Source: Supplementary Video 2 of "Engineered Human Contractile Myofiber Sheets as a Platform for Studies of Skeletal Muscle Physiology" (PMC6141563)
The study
The authors seed human skeletal muscle myoblasts on a stripe-patterned (50 µm) thermoresponsive surface, add normal human dermal fibroblasts, and transfer the cell sheet to a fibrin gel containing Matrigel, where it is cultured in differentiation medium. They test how such "myofiber sheets" respond to electrical pulses, a drug and repeated stimulation.

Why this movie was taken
It examines a sheet kept in culture for 2 months after induction of differentiation, while electrical pulses are given at 1 Hz through carbon electrodes in the medium (the methods give 10 V, 10 ms pulses for such observations). Single panel, phase contrast, no fluorescent marker and no drug. Field of view about 1066 x 800 µm (the unit is printed as "m", presumably µm). The methods give a camera rate of 30 frames/s; no clock or scale bar is visible in the frames shown, many file frames are repeats, and the playback speed and the exact times of the pulses are not stated.

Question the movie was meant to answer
After 2 months in culture, does the sheet respond to 1 Hz electrical pulses, and if so, how and where?

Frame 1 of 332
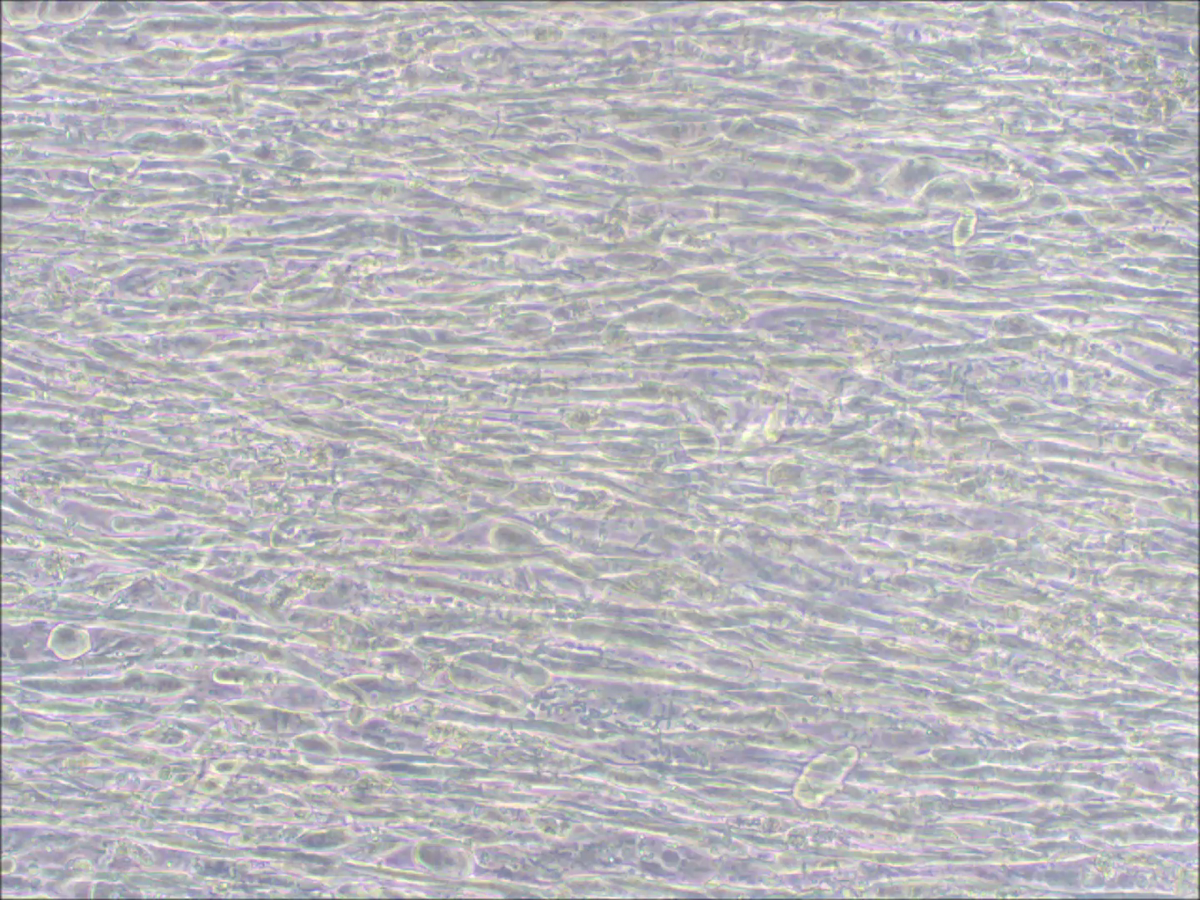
The sheet is a two-month-old human muscle tissue in which myoblasts, aligned by the stripe pattern, should have fused into multinucleated myofibers, with dermal fibroblasts between them and a soft fibrin-Matrigel bed beneath that can yield when the fibers pull. Long, slender cells still run largely parallel across the whole field, with a few oblique bundles, so the tissue has kept its alignment and stayed attached. Phase contrast cannot separate thin myofibers from fibroblasts here, and neither sarcomere striations nor nuclei are clearly resolved. Swollen profiles, granular patches and a few refractile bodies lie among the fibers; these are probably rounded or degenerating cells and debris, as expected in old cultures.

In excitable muscle, a field pulse depolarizes the membrane, voltage sensors in it trigger calcium release from the sarcoplasmic reticulum, and myosin pulls on actin until calcium is pumped back. At 1 Hz, a fiber with working calcium handling should have time to relax between twitches. The experiment asks whether this chain still works after two months, and whether all fibers or only some shorten, while passive neighbours are dragged along. One still frame cannot tell rest from contraction, so it serves only as the positional reference.

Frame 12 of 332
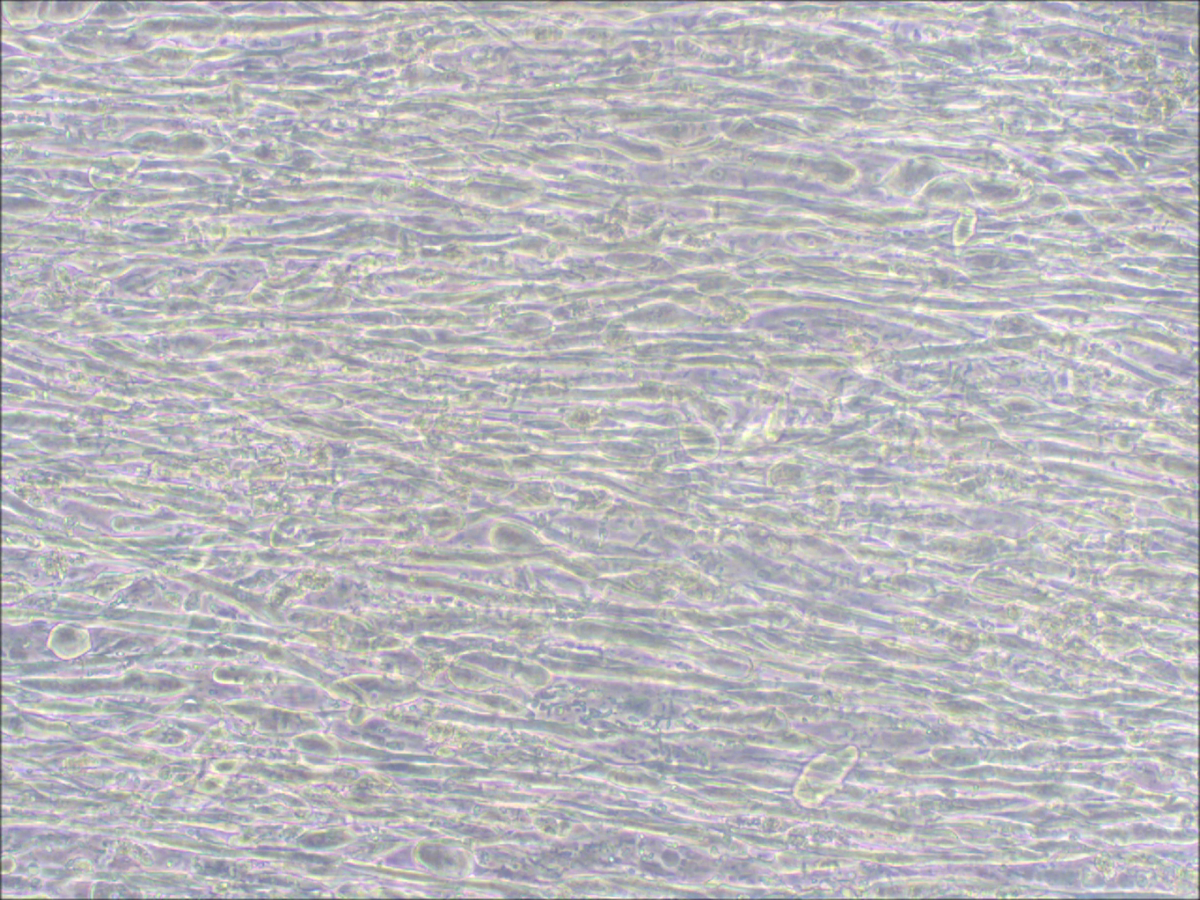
The sheet stays mechanically quiet over this interval: the aligned fibers, the swollen profiles among them and the refractile bodies all hold their positions, with no shortening, sideways bulging or dragging of neighbours that I can follow from frame to frame. The slight changes in cell-edge sharpness are no larger than compression flicker, so I do not count them as contraction.

This does not yet mean the fibers have failed to respond. If the file plays near the camera rate, these frames cover only about 0.4 s, less than one 1 Hz cycle, so the tissue may simply be resting between pulses, with calcium held in the sarcoplasmic reticulum and few cross-bridges pulling. The stillness does show no visible spontaneous twitching here and no drift of the gel, which gives a stable baseline: an abrupt, reversible displacement later would be easier to attribute to muscle contraction.

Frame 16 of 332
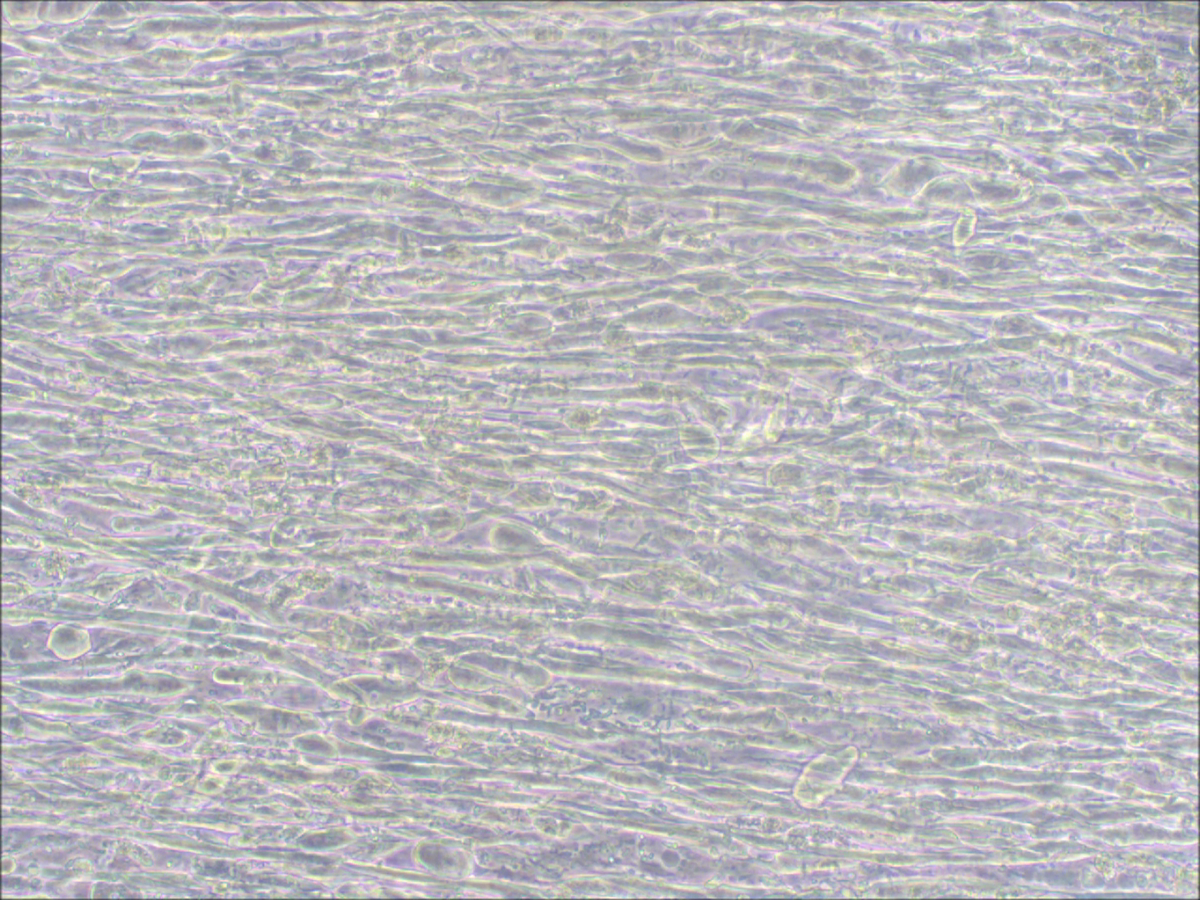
The sheet remains mechanically quiet over these four frames, with no twitch I can resolve. In the left-central region, where oblique bundles cross the aligned fibers, the long cells keep their course and width, and the rounded refractile body and swollen spindle-shaped cells beside them stay in place. Slight changes in edge texture there do not grow into a directed pull along the fiber axis, so I do not read them as shortening.

The interval is only about 0.13 s if playback matches the camera rate, and some frames may be repeats, so the stillness fits fibers resting between pulses. It fits unresponsive fibers equally well, because the pulse times are unknown. Skeletal fibers generally begin to shorten within tens of milliseconds of a field pulse, so a strong twitch begun early in this window should probably have shown; a very weak one could be hidden.

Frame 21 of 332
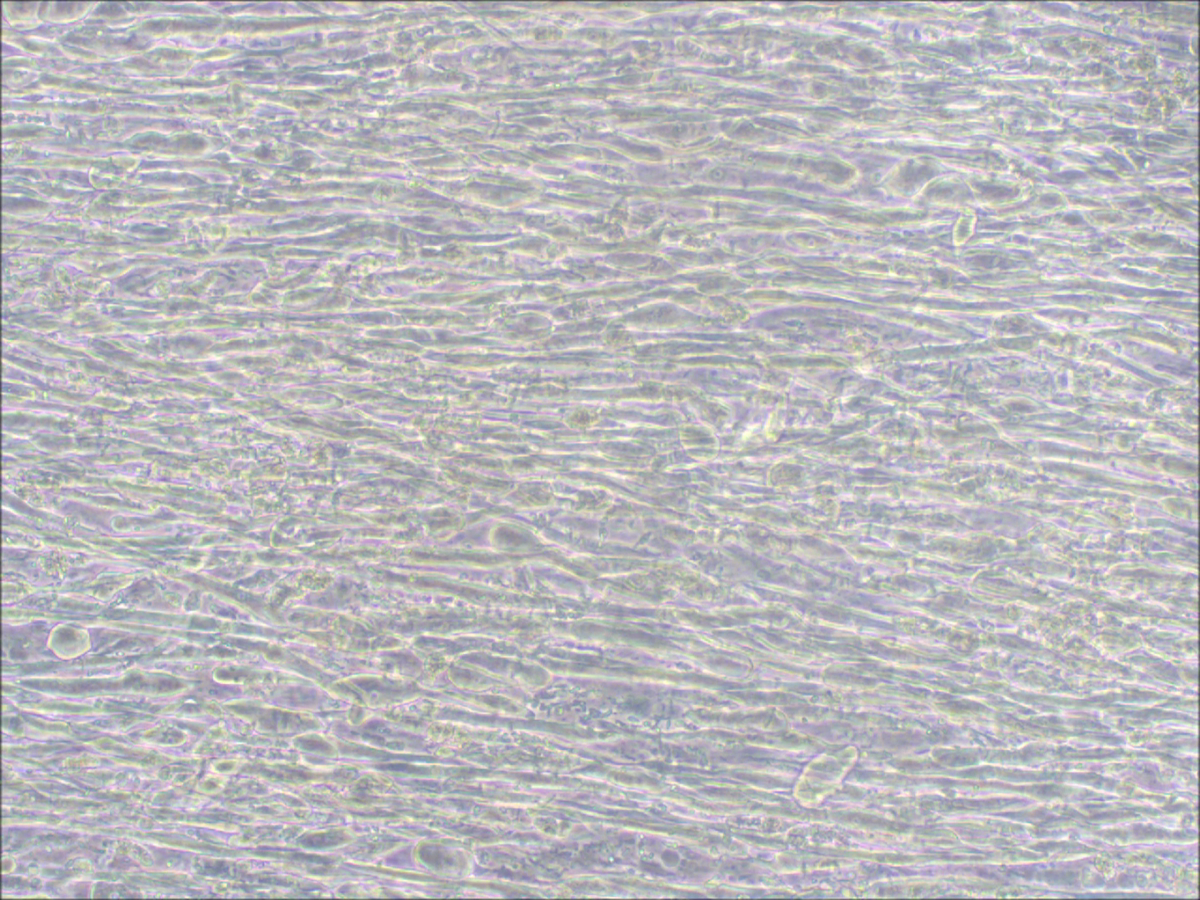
The sheet is still mechanically quiet, with no twitch visible over these five frames. Where the oblique bundle crosses the aligned fibers, the bundle, the rounded refractile body beside it and the swollen spindle-shaped cells below all keep their positions. Neither an active pull along a fiber nor passive dragging of its neighbours can be made out, and the faint changes in edge texture are no larger than the frame-to-frame flicker.

If playback matches the camera rate, about 0.7 s has now passed since the first frame, still short of one full 1 Hz cycle. The fibers may therefore be relaxed between pulses, with calcium probably held in the sarcoplasmic reticulum, or this part of the tissue may not respond. Stimulation may also not have begun. At that rate, about ten more frames would cover a full cycle, so stillness well beyond that point would begin to count against a strong response in this field.

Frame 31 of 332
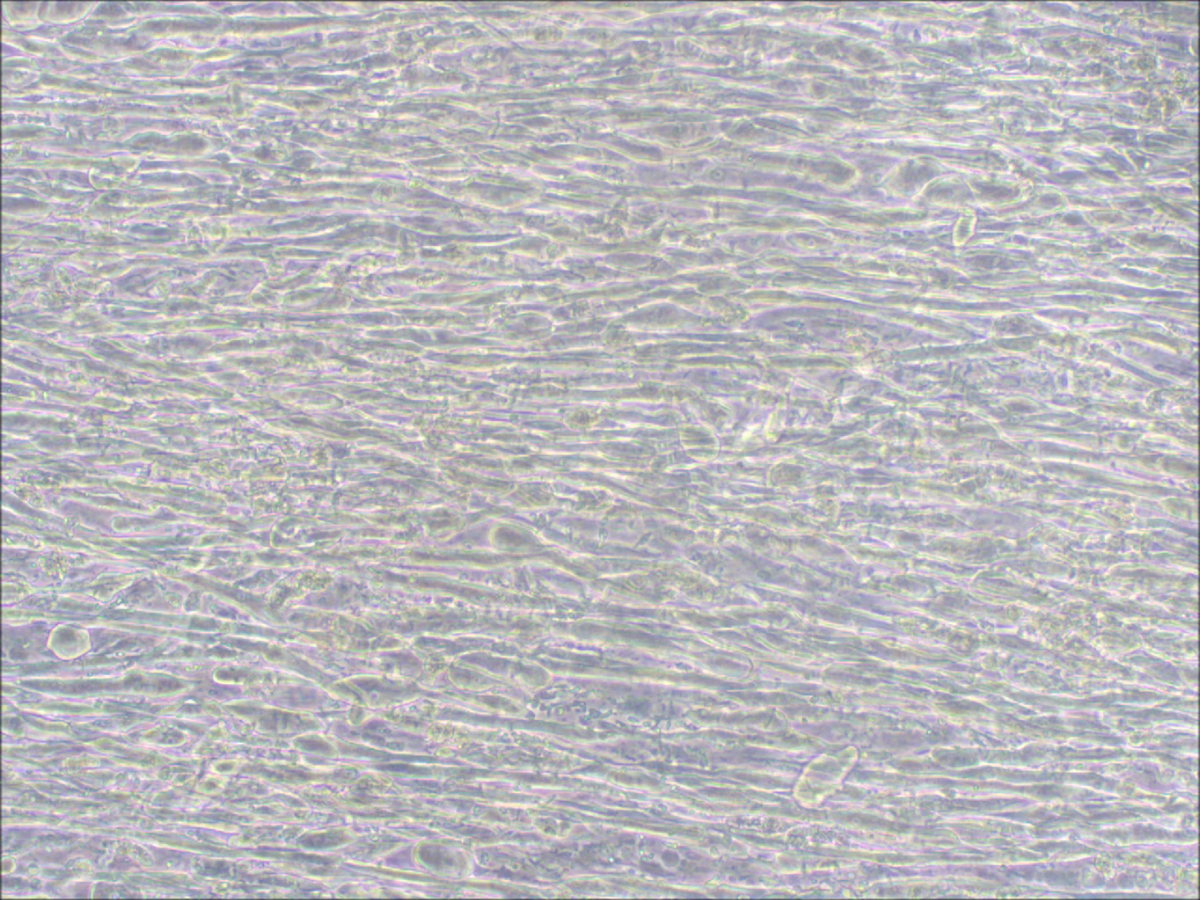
The sheet still shows no twitch, and this stillness now carries more weight. Around the oblique fiber in the right half, the fiber, the swollen profiles above it and the small refractile body beside them keep their positions throughout. The slight changes in edge texture nearby have no consistent direction, so I see neither active shortening nor neighbours being dragged.

If playback matches the camera rate, one full second has passed since the first frame, so one 1 Hz pulse should have fallen within it if stimulation was running. Twitches of cultured human myotubes usually last a hundred milliseconds or more, so a strong one should not have slipped between frames. Three explanations remain: the pulses have not started, playback is slowed, or these fibers respond weakly or not at all. In the last case, the failure could lie in excitation, calcium release, immature sarcomeres or stiff surrounding matrix, which stillness alone cannot separate.

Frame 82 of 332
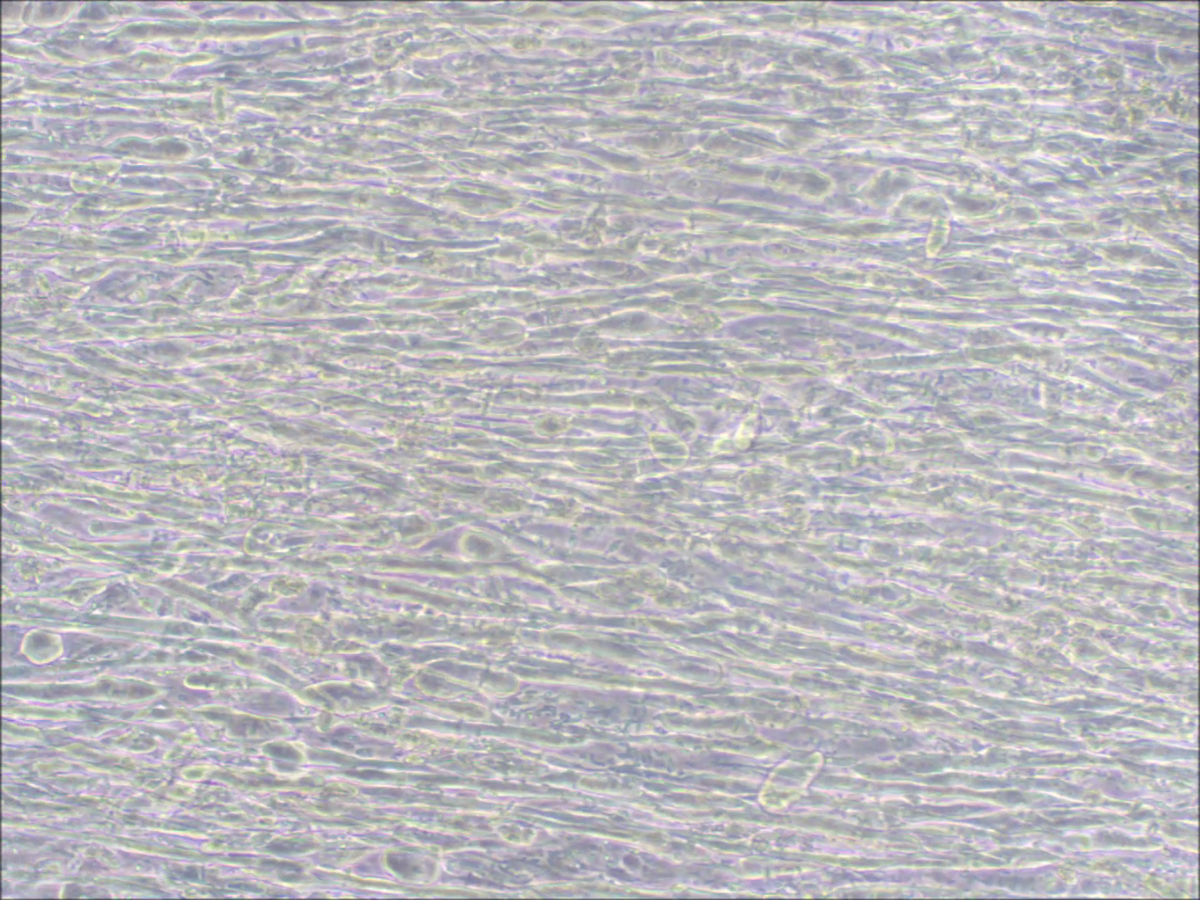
The sheet now twitches strongly as a mechanically coupled tissue, so the weak or absent response suggested at frame 31 is ruled out; pulses probably had not started. Two twitches occur in this interval, beginning at frames 40 and 71. In each, cells across the field are swept along the fiber axis toward the round refractile cell's side, away from the faceted body, and smear as they move. They peak only about four frames after onset, by about 105-110 µm in the upper right and 135-140 µm at the lower faceted body, then recoil over the next ten or so and rest between twitches. The offset now, about 22-32 µm, matches the phase 30 frames earlier, so it is late relaxation. The spacing fits 1 Hz at 30 frames/s.

Excitation, calcium release and cross-bridge pulling therefore probably still work in enough fibers. All regions start within the same frame, as expected when a field pulse excites fibers together. The recoil suggests calcium reuptake, with the stretched gel pulling the tissue back.

Most of this motion is passive transport, but the field itself shortens by about 2% at the peak. Since that amounts to only about 20 µm across the field, much of the pull must come from shortening beyond it, and individual active fibers cannot be identified.

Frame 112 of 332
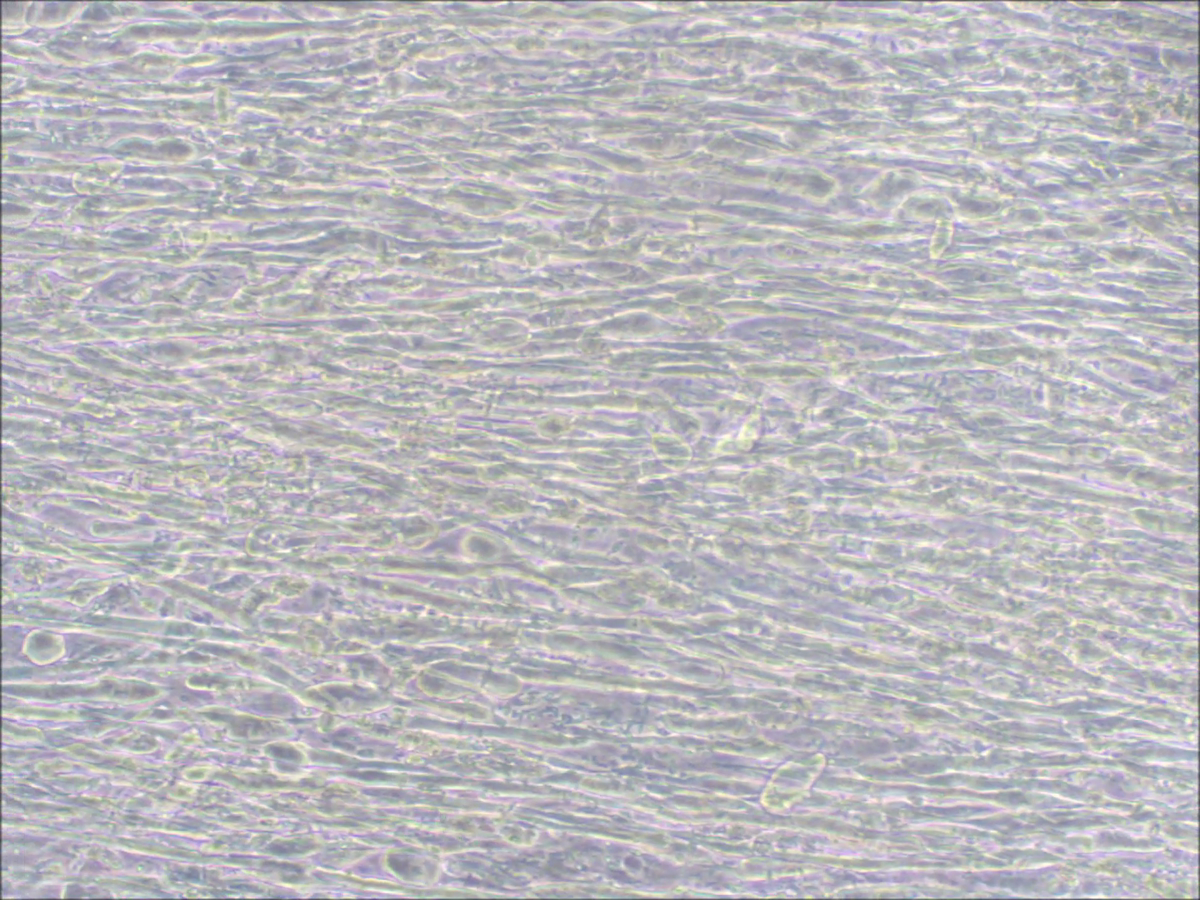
The sheet completes another full twitch and returns almost exactly to where it was 30 frames ago, with no visible detachment or lasting creep along the fibers. Its cells have nearly settled by frame 87 and rest through frame 97. By frame 102 they have been pulled along the fiber axis by about 75 µm in the upper right and 100 µm at the lower faceted body, and near frame 104 they peak at about 100 and 130 µm. They are still displaced at frame 107, already recoiling, and about 80% recovered now. The single excursion again fits 1 Hz at 30 frames/s, with relaxation between twitches rather than fusion.

The peak is about 3-5% smaller than in the previous twitch and about 7-8% smaller than in the first. This is a mild decline in displacement; slightly less calcium released per pulse or a softening gel could both explain it.

The lower part of the field travels roughly 30 µm farther than the upper right at the peak, so the sheet is sheared as well as carried, probably because active fibers and matrix attachment vary. Sustained repeatability suggests that calcium is cleared each cycle and that the elastic gel resets fiber length. Myofibers and dragged fibroblasts remain indistinguishable.

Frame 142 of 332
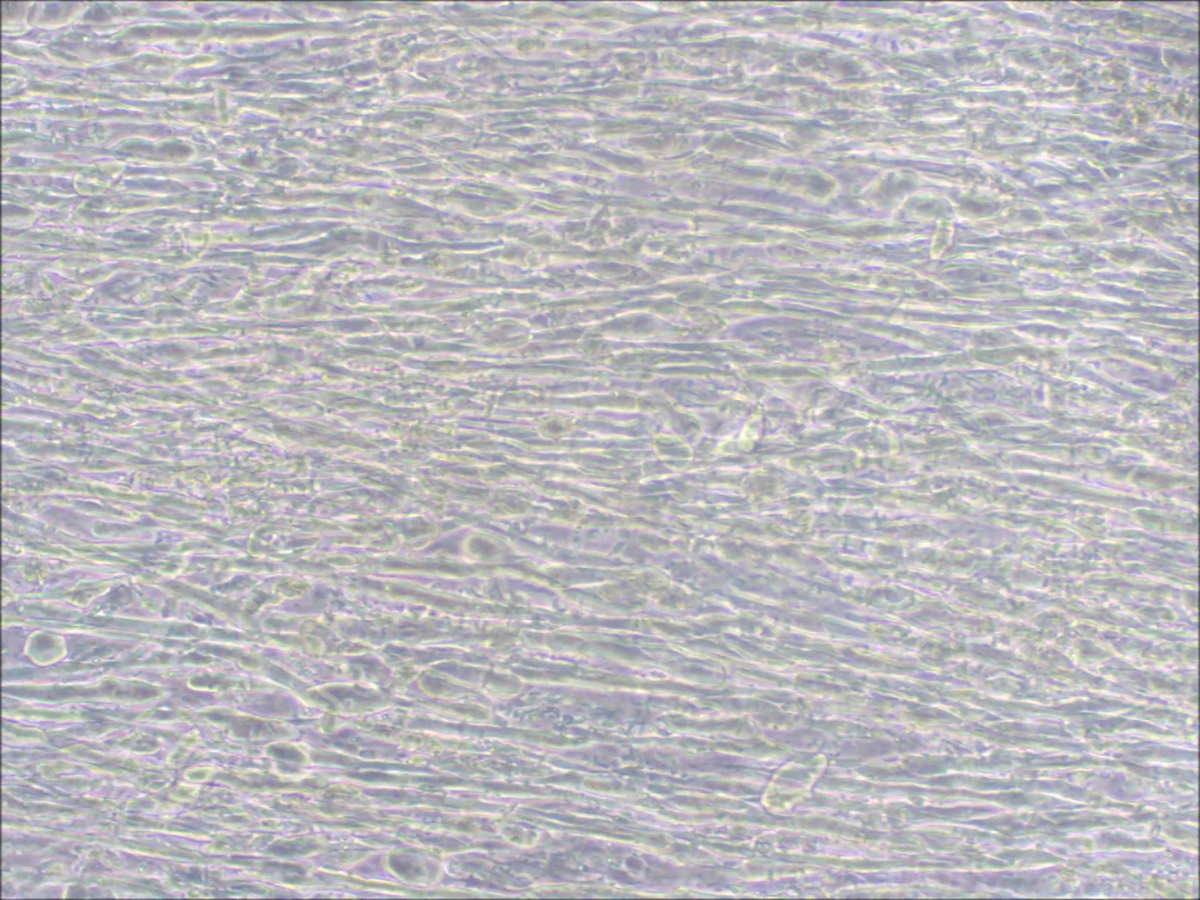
The sheet repeats the same twitch and relaxation, and its amplitude is now almost unchanged from the previous cycle, so the response is stable across successive pulses. Cells have nearly finished relaxing by frame 117 and rest through frame 127. By frame 132 they have been pulled about 80 µm in the upper right and 105 µm lower down, still smeared by motion. They peak near frame 134 at about 100 and 130 µm, are already on the way back and sharp by frame 137, and recover about 80% by frame 142. Landmark cells end within a few micrometres of where they were 30 frames earlier.

The response therefore has a brief peak rather than a sustained hold: about 0.13 s to rise and 0.16 s to fall halfway at 30 frames/s. This suggests that cross-bridge force falls soon after its peak as calcium is cleared, while the stretched gel pulls the sheet back.

The lower cells again travel about 30 µm farther, so the uneven load is probably a fixed feature of fiber force and anchorage. Refractile bodies near the center also change focus during the pull, probably because the sheet tilts or lifts slightly.

